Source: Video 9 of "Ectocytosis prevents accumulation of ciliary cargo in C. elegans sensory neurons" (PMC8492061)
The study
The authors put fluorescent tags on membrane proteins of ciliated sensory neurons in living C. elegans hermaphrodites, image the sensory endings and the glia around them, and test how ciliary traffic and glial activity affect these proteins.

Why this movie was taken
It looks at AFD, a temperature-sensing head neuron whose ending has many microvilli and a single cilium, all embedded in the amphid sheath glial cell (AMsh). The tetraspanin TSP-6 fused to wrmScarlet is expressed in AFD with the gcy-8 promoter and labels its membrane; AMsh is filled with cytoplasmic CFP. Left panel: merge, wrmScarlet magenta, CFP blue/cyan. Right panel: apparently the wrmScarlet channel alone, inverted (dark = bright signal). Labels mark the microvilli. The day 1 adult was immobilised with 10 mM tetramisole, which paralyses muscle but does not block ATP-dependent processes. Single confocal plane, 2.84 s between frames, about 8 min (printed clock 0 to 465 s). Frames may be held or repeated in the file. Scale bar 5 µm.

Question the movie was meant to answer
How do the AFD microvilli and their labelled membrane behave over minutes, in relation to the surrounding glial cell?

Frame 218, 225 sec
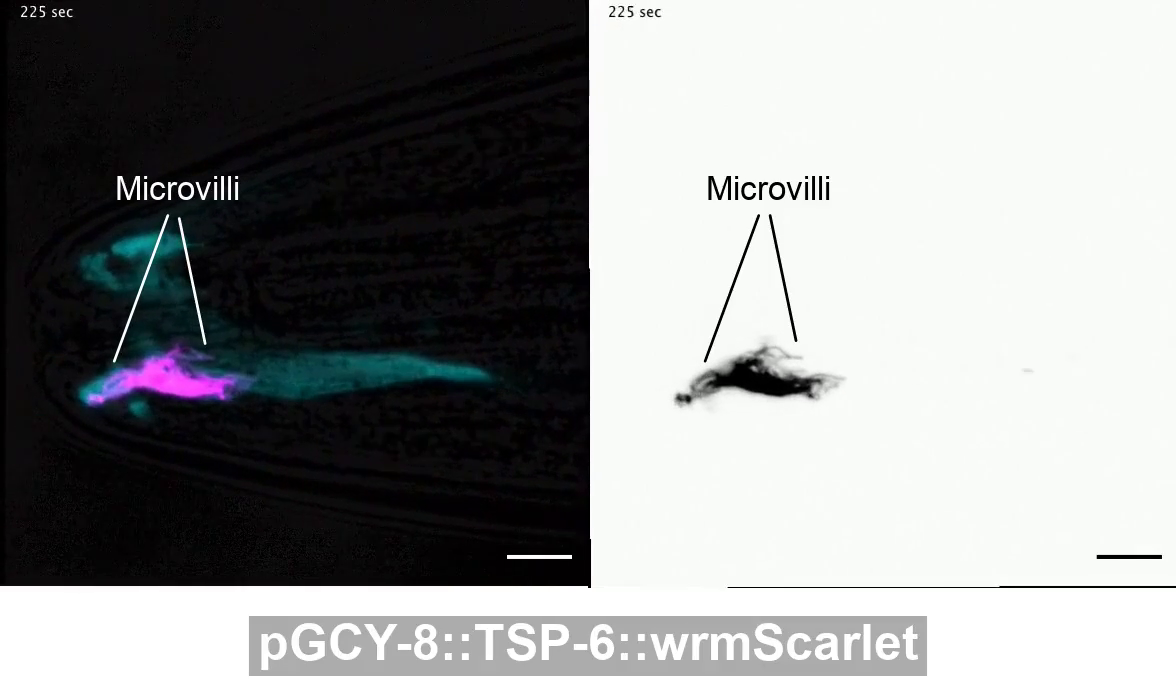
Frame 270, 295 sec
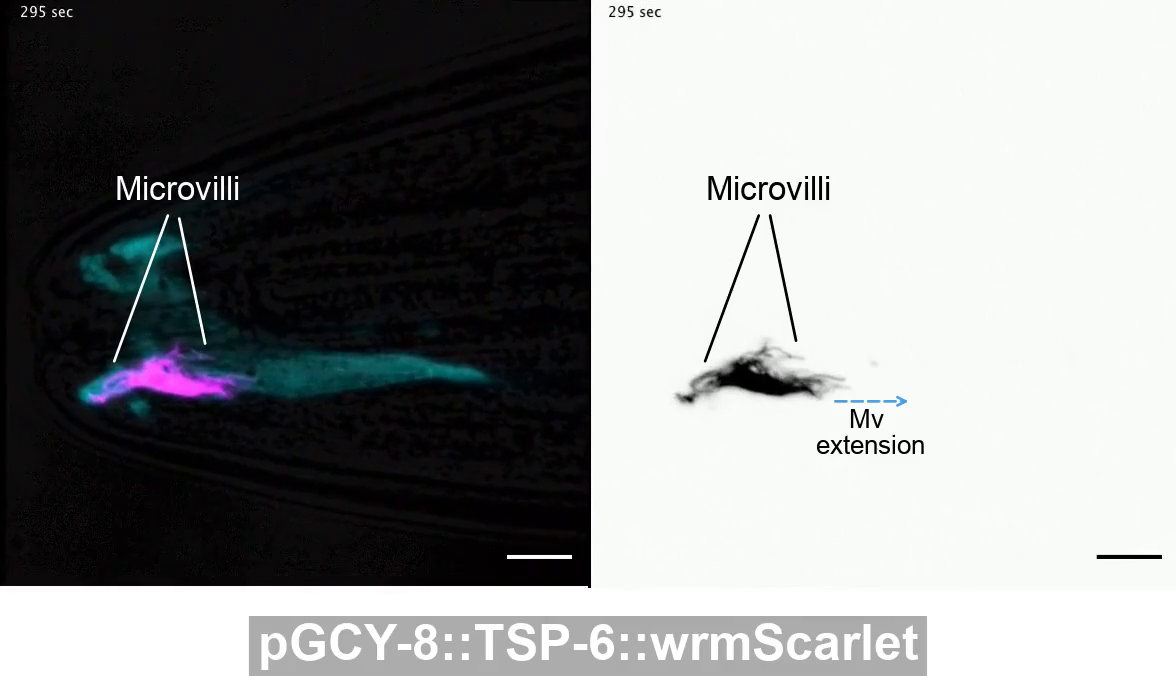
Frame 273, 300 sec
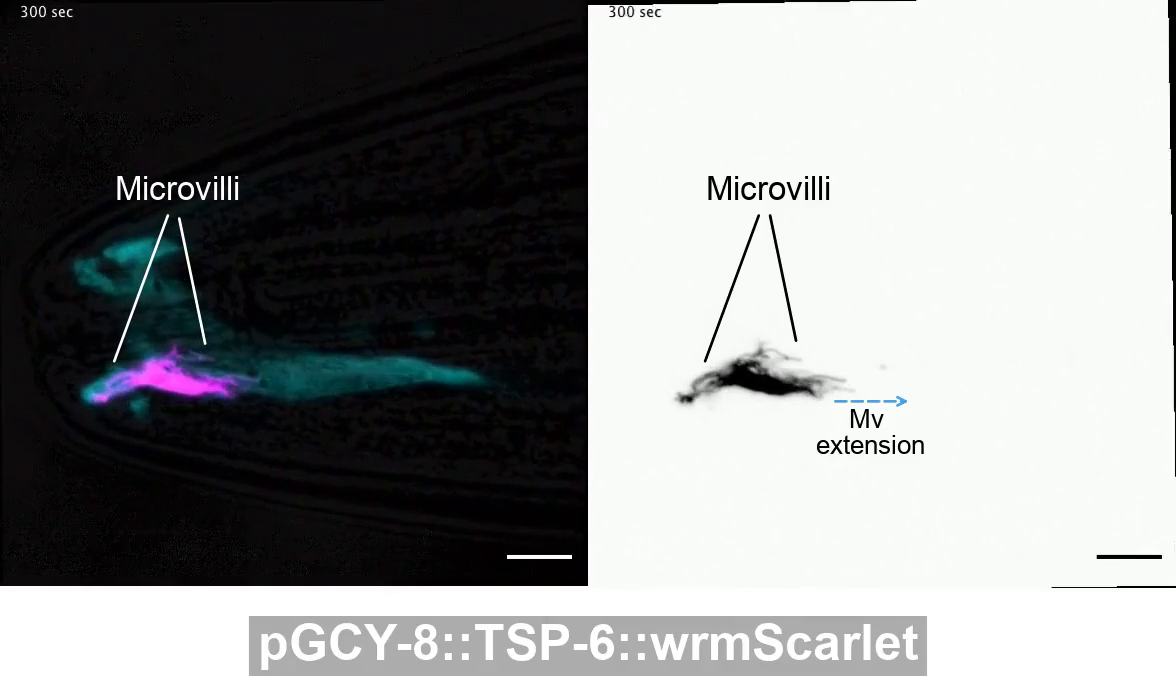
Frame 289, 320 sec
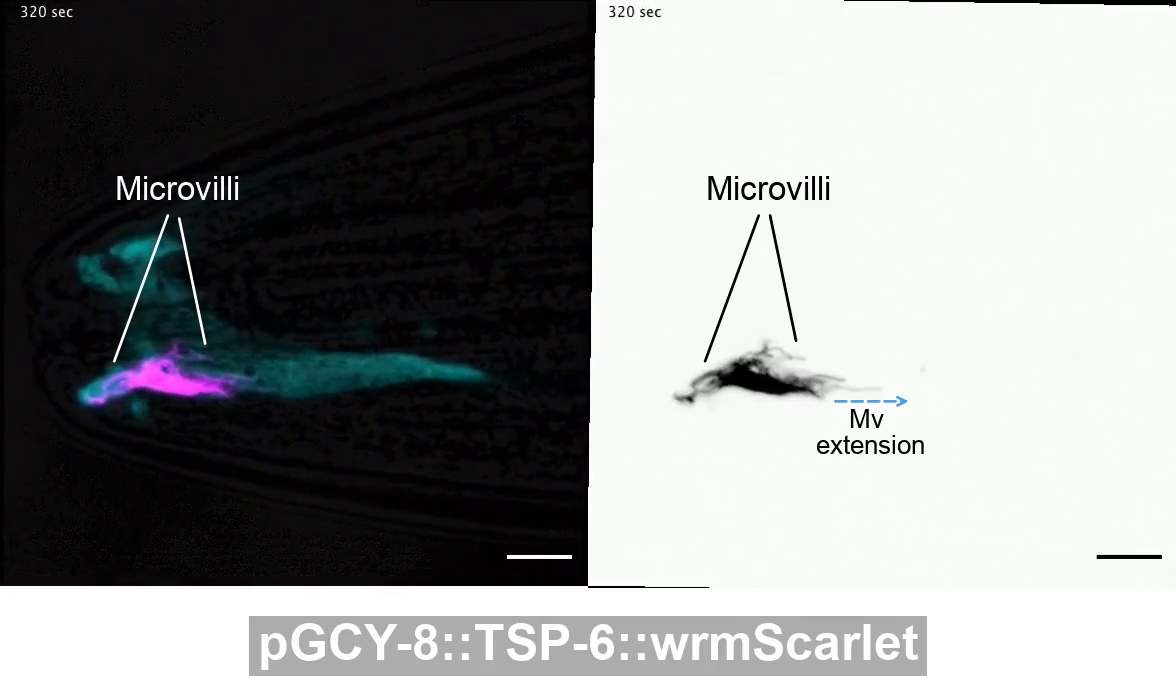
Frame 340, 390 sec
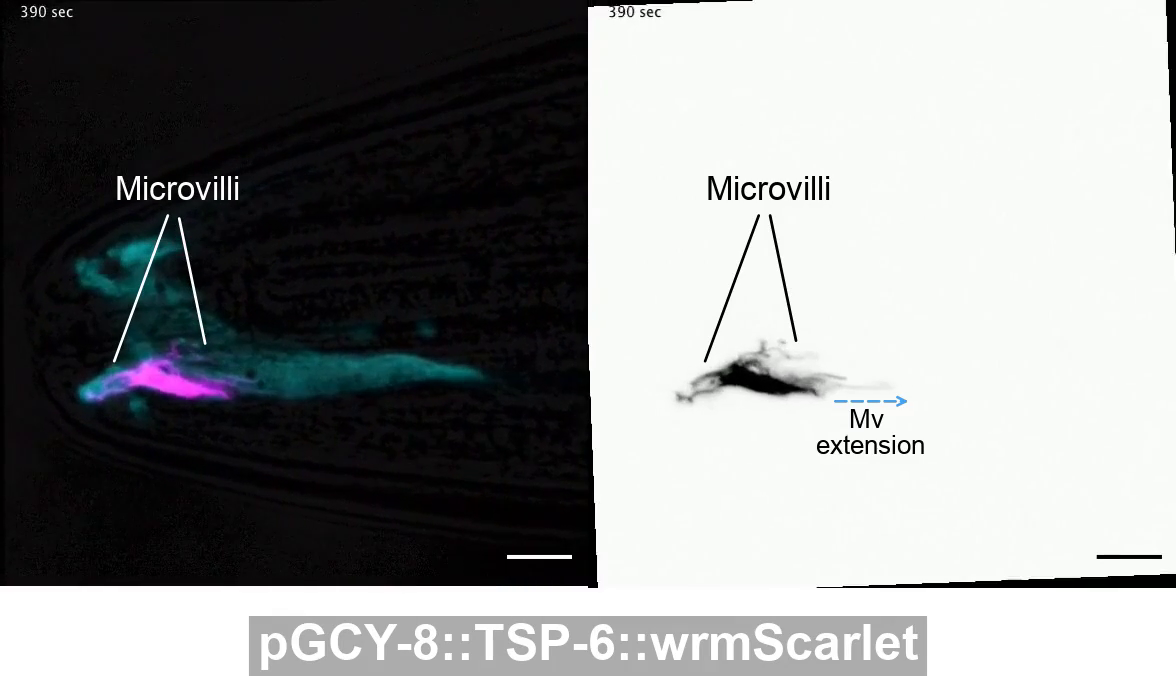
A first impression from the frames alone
TSP-6 specks run toward the microvilli, wait there and turn back. Seen: one speck came in at 240-260 s, paused about 20 s and went back. Two more came in at about 0.6-1 µm/s during 350-385 s; one parked about 30 s beside the upper microvilli and then apparently left at about 0.4 µm/s. A one-way route for discarded AFD membrane does not predict this. Inference: the specks could be delivery vesicles in AFD's dendrite, which would dock at the ending, or glial endosomes carrying AFD membrane back and forth on microtubules. If glial, AFD membrane might return to the contact site after uptake. Identity across the reversal is inferred, since single-plane tracking can swap specks.

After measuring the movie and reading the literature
One membrane speck came in, paused, turned back
In one movie of one worm, three specks of membrane from a temperature-sensing neuron ran towards its sensory ending rather than away, and one of the three stopped there for about 20 seconds and went back, but the movie cannot show whether they ride inside the neuron's own dendrite or inside the surrounding glial cell.

What is missing comes first: this movie has no dendrite or glial membrane marker, so the cell that carries the specks cannot be tested here.

AFD's ending sheds membrane into the sheath glial cell AMsh, and the passages I read in the source paper describe only outward flow for these vesicles. In this movie, three runs go the other way. Of these three, one was followed through a pause and a return. It came in at about 0.5 µm/s, stayed within 0.3 µm beside the slender upper microvilli from 260 to 280 s, then moved out 11 µm at about 0.17 µm/s. Pause and return are continuous. Its inbound link is weaker, because extra faint spots occur at 250 and 255 s and the signal rises on arrival. The other two came in at about 0.5 and 1.1 µm/s, with no return traced. The lane held 19 detections and three control bands none. Speeds use the printed clock; the 2.84 s in Methods would raise them up to 1.76 times.

The reader's second reversal is not supported. The speck that parks at 395 s is still there at the end, while a different, sharper one appears at 415 s and leaves at 0.37 µm/s. It may be a returned speck or a new fragment.

Two-way carriers in AFD's dendrite are the ordinary reading. A preprint reports receptor puncta moving both ways there, and Fig 6D shows a tetraspanin speck on that dendrite. The glial reading has some support: specks lie within the AMsh silhouette, stop at microvillus tips, and share a band with the released fragment. An inbound speck in Video 4 leaves the filled IL2 dendrite for part of its path, but lies along it elsewhere, and another IL2 dendrite is possible. CFP exclusion did not discriminate, and the parked speck sat where CFP was dim. Focus or tilt also drifts during the movie.

Pause and return occurred in none of four other movies, one of which was seen only as stills; clear inbound movement occurred in one. Left as new, beyond the preprint, is a single TSP-6 speck followed through arrival, pause and return. Several figures and supplements stayed unopened, so absence from the paper is limited to what was read. The listed AFD TSP-7 and mEGFP strain could decide between the two cells.

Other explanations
1) Glial endosomes carrying AFD membrane both ways (about 35%). For: AMsh overlap, stop beside microvillus tips, shared band; in Video 4 the inbound speck lies 19-28 px off the filled IL2 dendrite for part of its path, on the detour used by outbound specks. Against: no glial membrane marker; Video 4 has no glial marker and another IL2 dendrite could carry that speck, which also lies within 2-5 px of the dendrite for the rest of its run; CFP is not excluded at specks (centre/ring 0.97-1.27 for run 1), but the authors' outbound speck gives 0.99-1.35, so this does not discriminate. Run 1 parks where CFP is dim (about 42 against 60-97 along the lane), which does not favour glia.
2) Identity swap (about 15% for run 1, mostly at its inbound link; about 50% for the 415 s departure being a returned speck or not). For: two spots at 250-255 s, signal change on arrival, a departing spot passing a stationary one. Against: pause-to-return is continuous in position and signal.
3) Drift, registration or compression artefact (under 3%). Against: 0 detections in control bands and runs of many µm while the ending stays put.
4) New microvillus fragment: plausible for the 415 s departure only.

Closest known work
Nearest: PMC12377508 (opened, passages; bioRxiv 2025; its movies not viewed): GCY-18 and GCY-23 puncta move both ways in the AFD dendrite beside the ending. Same: AFD, two-way puncta, same place. Left as new: a TSP-6 speck followed through arrival, pause and return (1 event), with the cell unknown.
PMC8079151 (opened, passages): AFD fragments leave at 0.8 per min and travel at 1.05 µm/s down AMsh towards the soma. Differs: only soma-ward travel in the passages read; my outbound speeds after parking are slower (0.17 and 0.37 µm/s by the printed clock).
PMC12675366 (opened, passages; review): glial uptake, no return traffic in the passages read.
PMC10035078 (abstract only): dynein supports two-way late endosome movement in dendrites.

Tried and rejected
CFP exclusion at specks as a test of glia versus dendrite: not discriminating. Averaged red signal to reveal the AFD dendrite: only the moving-speck lane and a static spot at (1072,356). The 395 s parked speck as the one that leaves: rejected, it is there at the end. A possible earlier reversal at 220-230 s (x 1043, 1027, 1049): three faint positions, not linked, not counted. Video 5 kymographs: too crowded; the lower one in a check was spoilt by the printed arrow. Video 1 kymograph: no clear return. Statement in my first version that run 1's speck was the only spot throughout: narrowed, since extra faint spots occur at 250 and 255 s.

